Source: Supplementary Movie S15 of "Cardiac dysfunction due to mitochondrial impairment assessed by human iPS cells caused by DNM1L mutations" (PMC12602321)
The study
The authors made induced pluripotent stem cells from two children with DNM1L mutations and from a healthy donor, and turned them into heart muscle cells (cardiomyocytes) in culture. DNM1L encodes Drp1, a protein that divides mitochondria. They compared mitochondria, calcium handling and movement between the lines.

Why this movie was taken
It belongs to a set filmed with a live-imaging motion analysis system (SI8000), before and after isoproterenol, a beta-adrenergic drug, at 0.03, 0.1, 0.3 and 1.0 µM, about 5 min at each dose. The file has no label for line or dose. As the last of 15 movies (three lines, five conditions), it is probably patient 2 (Thr586Lys) at 1.0 µM, but this is inferred from file order. Single phase-contrast view, 4× objective, no fluorescent marker. Recordings were 10 s at 150 frames/s; the playback speed of this file is not stated. Scale bar 200 µm.

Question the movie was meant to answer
Do the cells beat, and how often, how fast and how evenly across the field do they contract and relax?

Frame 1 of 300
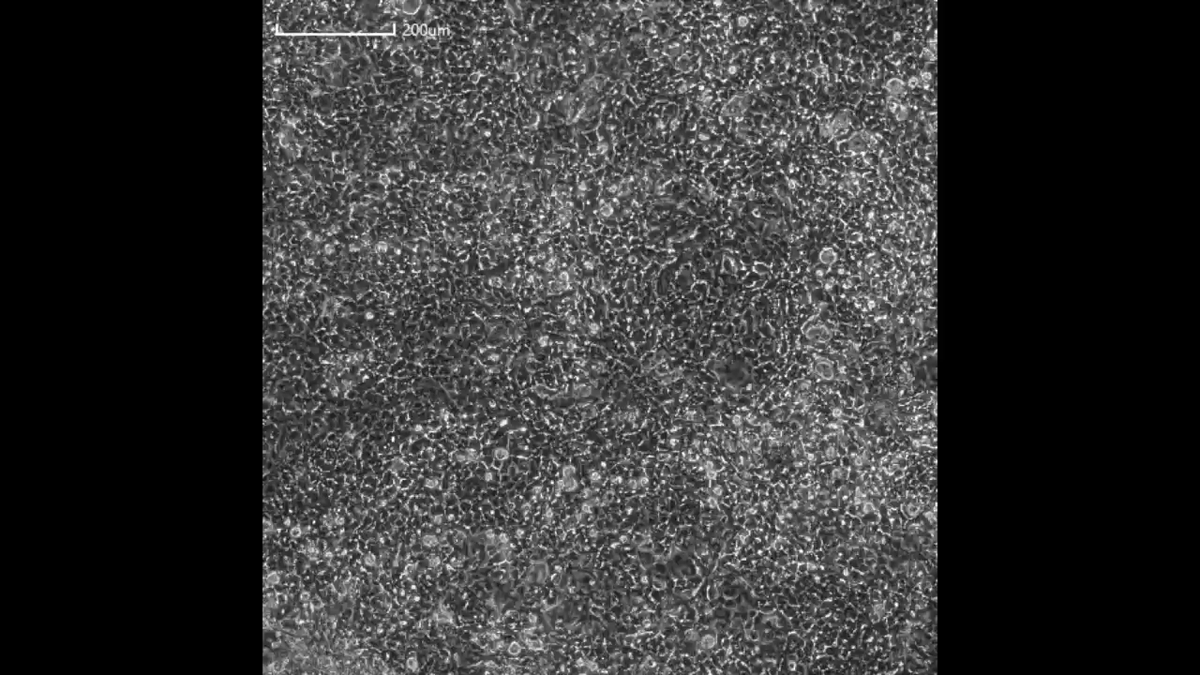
The cells form a confluent sheet of iPSC-derived cardiomyocytes, crowded edge to edge across roughly a millimetre, with phase halos marking their borders and granules. Rounded, refractile bodies scattered on top are probably dying or loosely attached cells. The few smoother patches, such as the one low in the close-up, may be thinner areas or flat non-muscle cells; without a marker I can't tell.

In such sheets, pacemaker-like cells depolarize spontaneously and gap junctions pass the action potential on. Calcium entering through L-type channels releases more from the sarcoplasmic reticulum, and myosin then pulls on actin until SERCA and the sodium-calcium exchanger clear the calcium. Isoproterenol, through beta receptors, cAMP and PKA, normally quickens both the rhythm and relaxation. Each cycle costs ATP, much of it mitochondrial in cardiomyocytes, so faulty Drp1 fission could limit energy supply or disturb calcium handling, and raising the demand tests that reserve. This is probably the Thr586Lys line at the highest dose, though only file order says so.

For now the sheet is continuous, without large gaps that would obviously block conduction. One still frame cannot show whether it is resting or mid-contraction; displacement of the cell borders in later frames will report the beat.

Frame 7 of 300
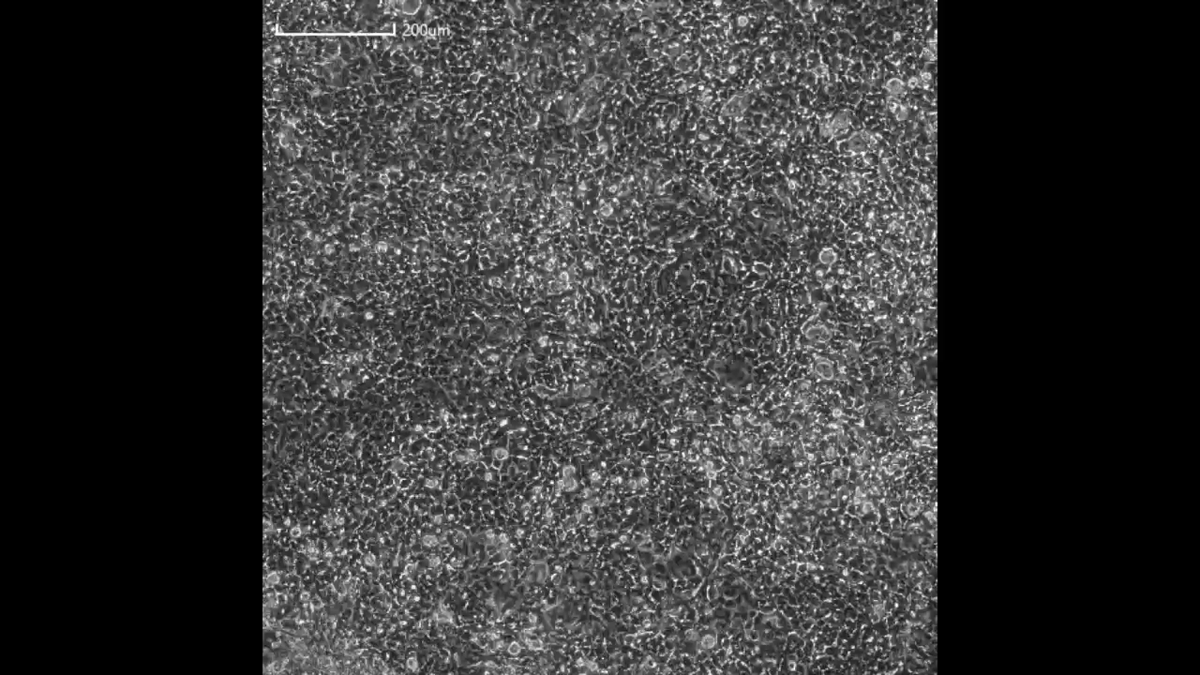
The cardiomyocytes are settling, probably the last part of relaxation from a beat that began before the file. From frame 1 to 7 about half of the sheet shifts slightly, typically by 0.2 µm and in a few places by about 1 µm, and the movement slows from step to step until it nearly stops. No new contraction enters the sheet, and the ring-shaped bodies stay within 0.1 µm.

A decelerating drift is what relaxing muscle would give: SERCA and the sodium-calcium exchanger clear calcium quickly at first, cross-bridges detach, and stretched neighbours and adhesions bring cells back to rest length. Image refinement at the start of a compressed file could add to it, so I hold this as likely, not certain.

Once the drift ends, the sheet should be in diastole, with pacemaker-like cells drifting toward threshold. These six steps cover about 0.2 s if the file spans the full 10 s recording, or 0.04 s at native speed, too short to judge rate, drug response or any effect of the Drp1 mutation.

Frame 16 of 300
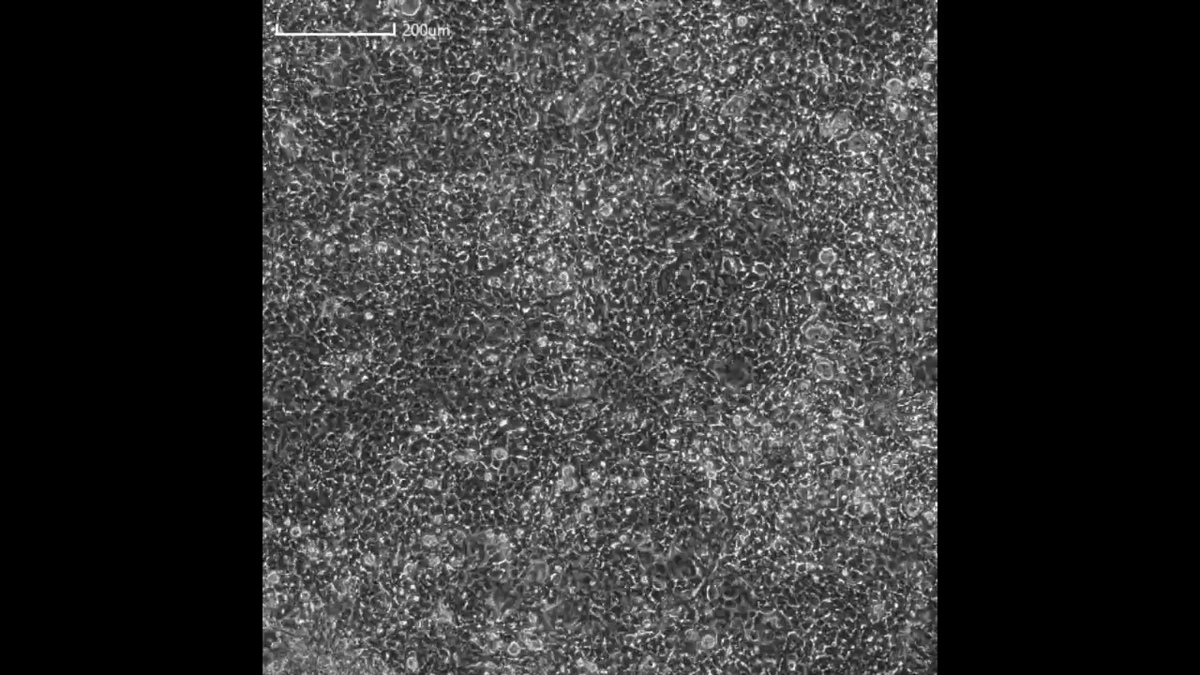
The cardiomyocytes rest through frame 15 and then contract abruptly in the last step, across the whole field. Between frames 8 and 15 most of the sheet stays within about 0.05 µm, which is diastole. At frame 16 nearly nine tenths of it moves at once, typically by 0.6 µm and by up to about 1.8 µm, and cells near the edges move as much as those in the middle.

The earlier position was therefore rest. An action potential must have just crossed the sheet, with calcium release letting myosin pull. The near-simultaneous start fits cells coupled by gap junctions: in comparable sheets paced at 1 Hz the excitation travels at about 0.2 m/s (PMC7511828), fast enough to cross this field in about 6 ms, far less than one step if the file spans 10 s. The order of activation is thus not resolved here.

Movements this small need not mean little force, because cells joined to one another and to a rigid dish shorten almost isometrically. Beat rate and drug effect remain open after one onset.

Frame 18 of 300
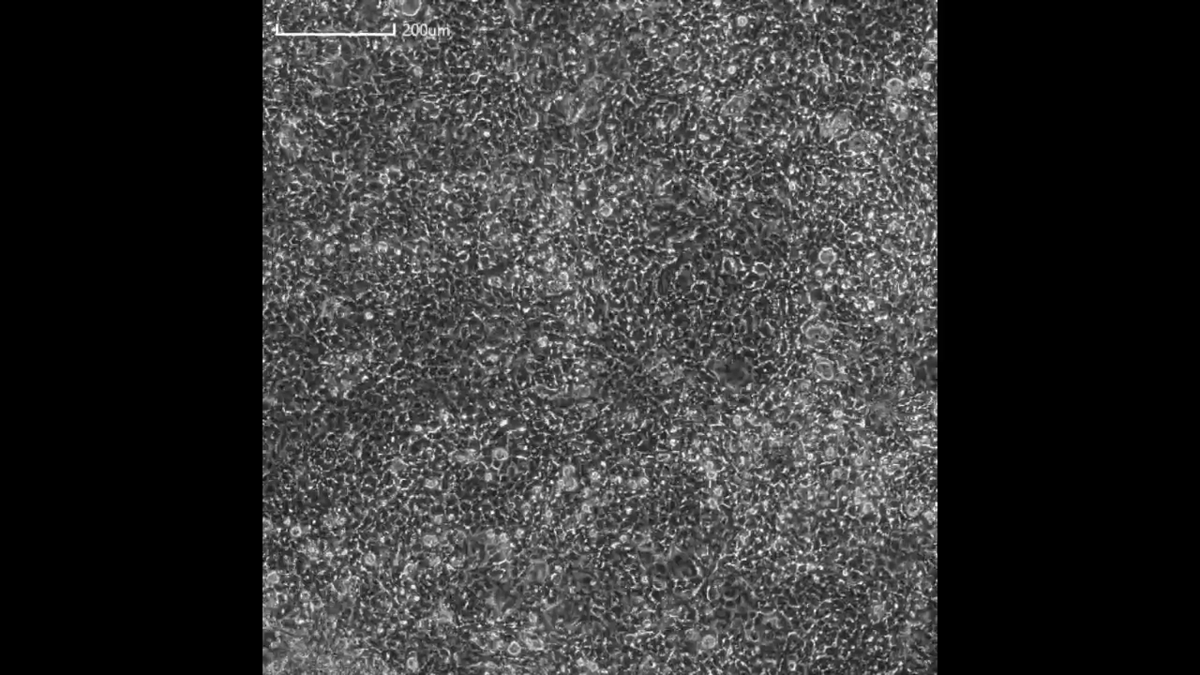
The cardiomyocytes are near peak contraction. The sheet stays about 0.6 µm from rest, as far as at frame 16, but the cells keep rearranging: over these two steps most regions move another 0.5 µm, in changed directions, so the pull is being redistributed rather than simply growing. The radiating smooth patch and one of the two large ring-shaped bodies beside it shift by nearly 1 µm, the other by about 0.3 µm.

This is expected when calcium is high everywhere but cells differ in strength, timing or grip on the dish. Those that shorten first drag weaker neighbours, which then develop their own force and pull back. Rounded bodies on top are carried along, so their motion reports the cells beneath them. Later movement at one place therefore need not mean the action potential arrived later there.

Motion shared by the whole sheet and lasting several steps makes this a real beat. Two steps span about 0.07 s if the file covers 10 s, so relaxation and isoproterenol's effect cannot yet be judged.

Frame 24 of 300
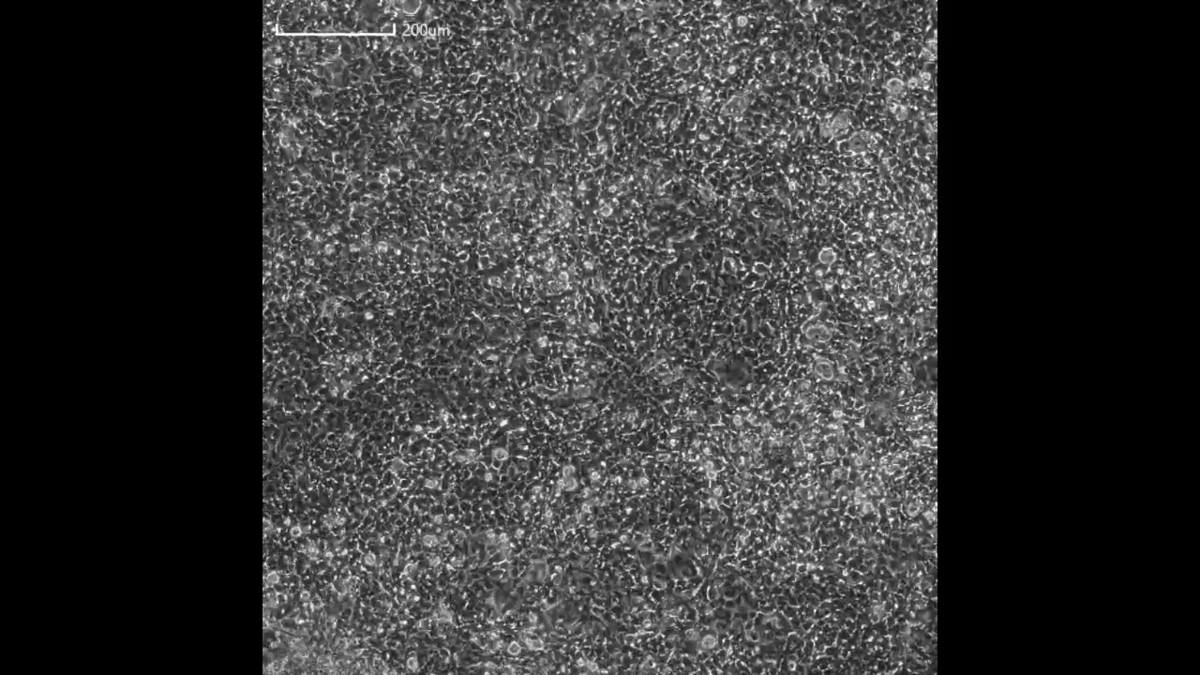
The cardiomyocytes hold their contracted positions until the last two steps, when part of the sheet starts to relax. At frames 23 and 24 about a sixth of the regions move, mostly by less than 1 µm, and the sheet's typical distance from rest falls from 0.60 to 0.54 µm. The ring-shaped bodies and the radiating patch have not moved yet.

Relaxation beginning in some places first would mean that calcium clearance by SERCA and the exchanger, or the balance of pull with neighbours, differs between cells. However, frames 18 to 22 are exact repeats of one image, a compression freeze, so the apparent plateau is not evidence that peak shortening was held, and the order in which regions let go may also be distorted here.

What stands is that the sheet is still mostly contracted eight frames after onset, about 0.27 s if the file spans 10 s, and that the change now is toward rest rather than further shortening. No relaxation speed or drug effect can be read from it.

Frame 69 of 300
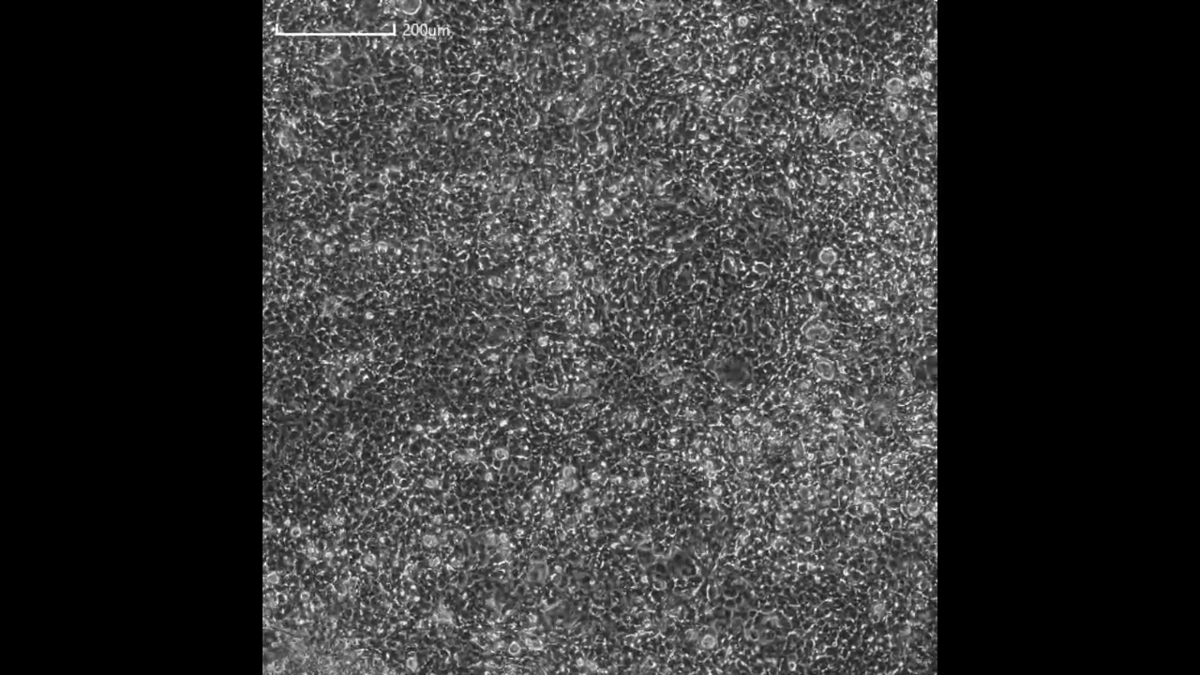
The cardiomyocytes beat twice more in this interval, and at frame 69 they are halfway through relaxing from the latest beat. The first beat ends by about frame 33, new contractions start at frames 38 and 61, and each again displaces the whole field by about 0.6 µm typically. At frame 69 the sheet is still some 0.3 µm from rest.

The intervals between onsets are 22 and 23 frames, or 0.75 s and about 80 beats/min if the file spans 10 s; native speed would make it about 400, which is implausible. So pacemaker-like cells fire steadily and each action potential triggers calcium release throughout the sheet. Contraction reaches nearly full size within one or two frames, whereas the return takes several, as expected when release is abrupt and clearance by SERCA and the exchanger is slower.

After the second beat the sheet comes back to within about 0.05 µm of its rest position, so the movement is elastic, without detachment or lasting contracture. Small displacement alone does not show low force or a Drp1 defect.

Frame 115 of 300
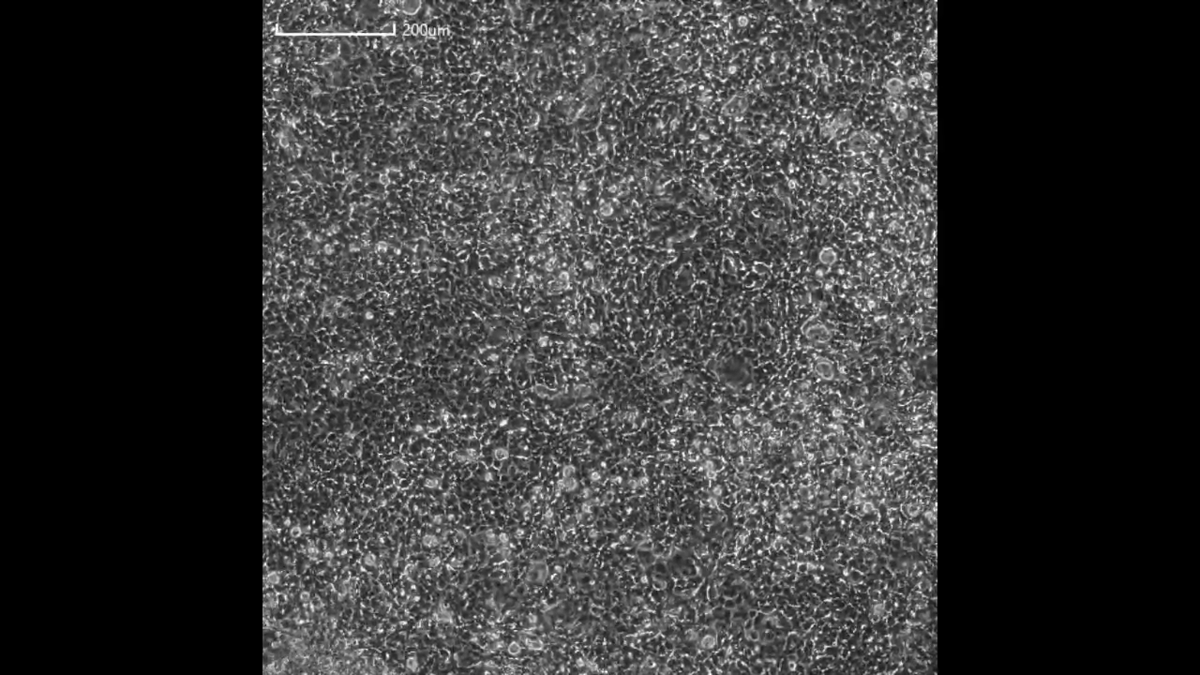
The cardiomyocytes complete the beat begun at frame 61 and contract twice more, with onsets at frames 84 and 106. Frame 115 catches the sheet late in relaxation, about 0.2 µm from rest after a typical displacement of 0.6 µm. The intervals of 23 and 22 frames match the earlier ones, so the rhythm is holding at about 80 beats/min if the file spans 10 s.

The cells move in nearly the same way in each beat, direction and size included, as they should if the same cells pull against the same neighbours and adhesions each time. That repeatability also sets the beat apart from image flicker. Between beats the sheet is still for about 10 frames, with calcium presumably low and cross-bridges detached while pacemaker-like cells drift toward threshold.

The sheet returns to the same rest position, with no sign of contracture or detachment. ATP shortage or calcium overload from faulty Drp1 would probably build up more slowly than these 1.5 s, so this stability does not test mitochondrial reserve.

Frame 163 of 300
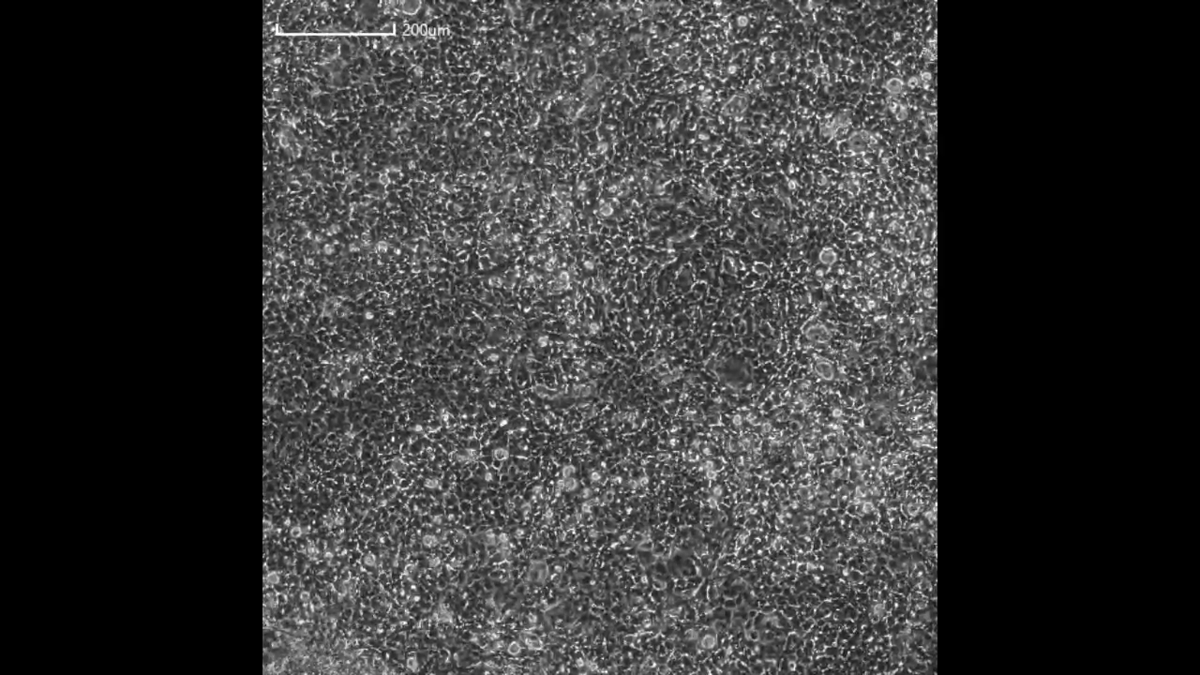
The cardiomyocytes beat twice more, with onsets at frames 129 and 152, and by frame 163 they have almost finished relaxing, about 0.1 µm from rest. Both beats are field-wide and as large as the earlier ones.

Within each beat the cells do not simply shorten and lengthen together. Soon after onset one arrangement of pulls appears, and a few frames later another replaces it, although the sheet's typical displacement stays near 0.6 µm. Roughly a third of the regions reverse direction in between, and about as many keep it. Cells that shorten early are probably then pulled back as neighbours keep or gain tension and they themselves begin to relax.

This kind of multiphasic motion is known from iPSC-cardiomyocyte sheets on rigid dishes, where it occurs despite identical action potentials in the same areas and disappears when the sheet is detached or grown on soft gel (PMC9299844). It thus points to mechanical differences between coupled cells, not necessarily to uneven conduction. Compression can distort the fine timing, and none of this tests Drp1 directly.

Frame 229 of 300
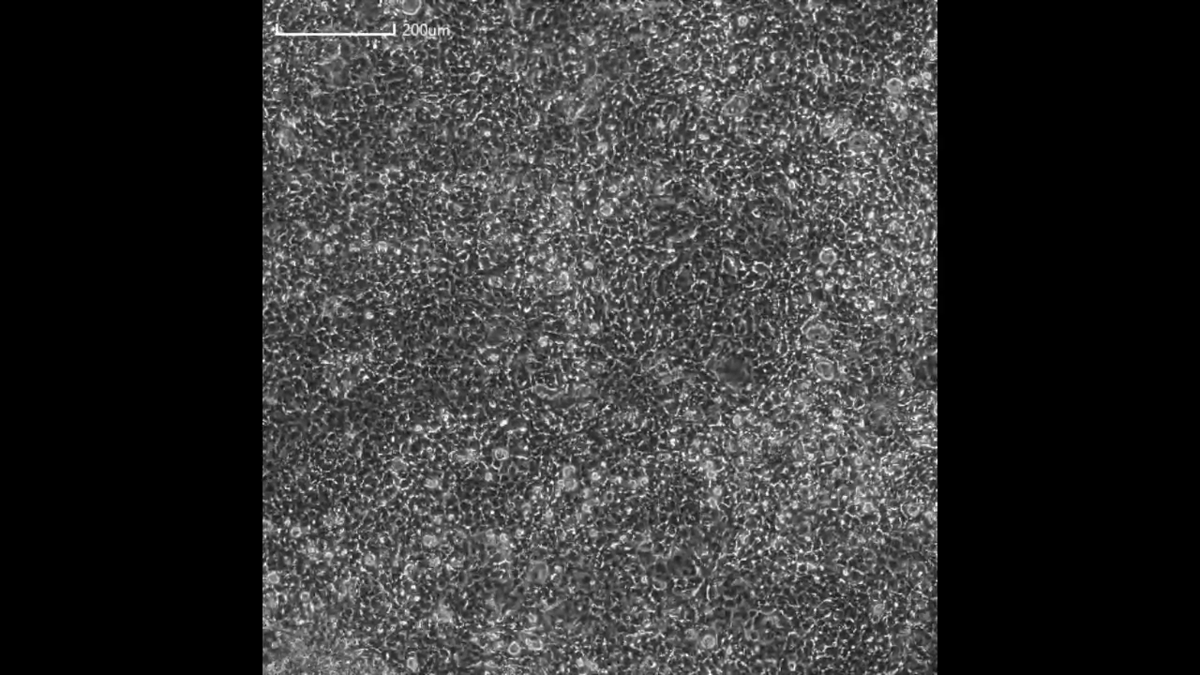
The cardiomyocytes contract three more times, with onsets at frames 174, 197 and 220, and at frame 229 they are in the last part of relaxation, about 0.16 µm from rest. The onsets remain 22 or 23 frames apart, which is as even as the frame spacing can show. No beat is skipped, early or doubled, so the pacemaker is stable and conduction to this field does not fail.

Most of the sheet starts together: about three quarters of the regions reach half of their own largest displacement within one frame of onset. The remainder, scattered or in bands, peak later, probably because they are first held by opposing pulls or are stretched by neighbours. Since excitation crosses such a field in milliseconds, lags this long look mechanical rather than electrical, though voltage was not recorded.

Each time the sheet goes back to the same rest position, which argues against growing contracture over this interval. Steady beating fits working calcium cycling and enough ATP for the moment, but this interval has no pre-drug comparison to show what isoproterenol changed.

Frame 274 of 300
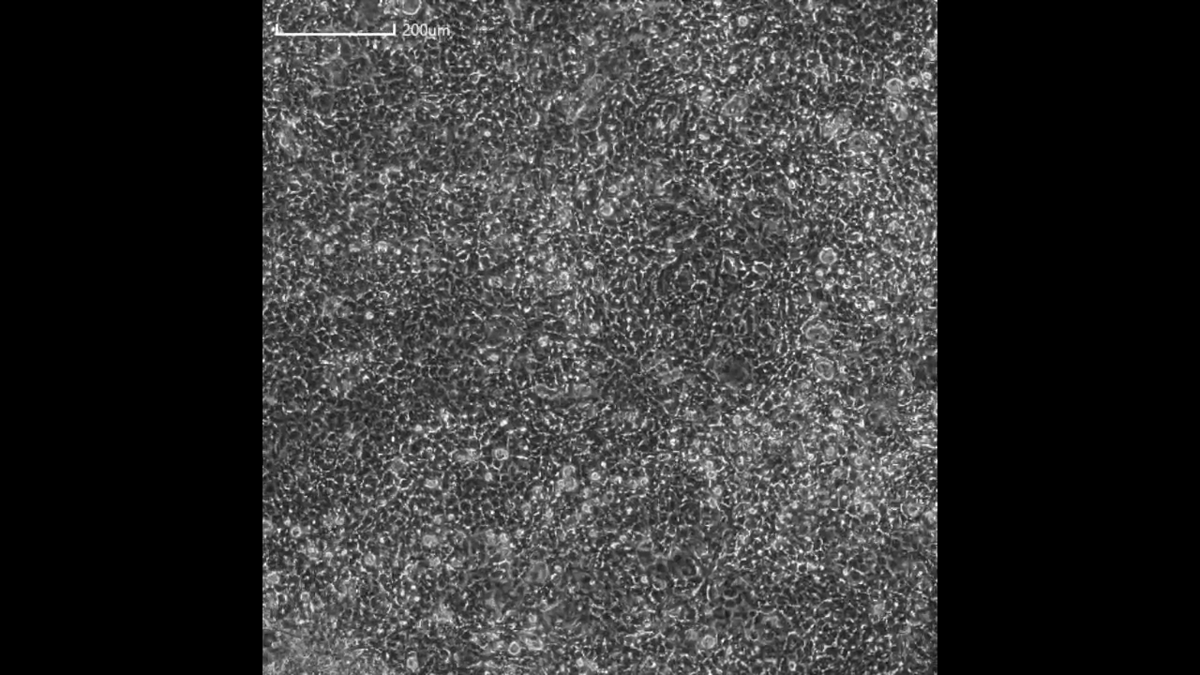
The cardiomyocytes beat twice more, with onsets at frames 242 and 265, and frame 274 again falls late in relaxation, about 0.2 µm from rest. Typical displacement is the same 0.6 to 0.7 µm as before, so contraction is not fading as the beats accumulate.

Each beat keeps its asymmetric course. The sheet reaches nearly full displacement within one or two frames, stays displaced for about 8 frames while the pulls are redistributed, then needs a few more to settle. In heart cells calcium release is fast and synchronized, while relaxation waits for SERCA and the exchanger and for cross-bridges to let go. The relaxation after frame 242 is cut short by a refresh of the whole compressed image at frame 251 and should not be used for timing.

Constant amplitude and rest position show that the cells meet the cost of beating over these seconds. They do not rule out a smaller energy reserve in cells with faulty Drp1, which would need longer or heavier work to appear.

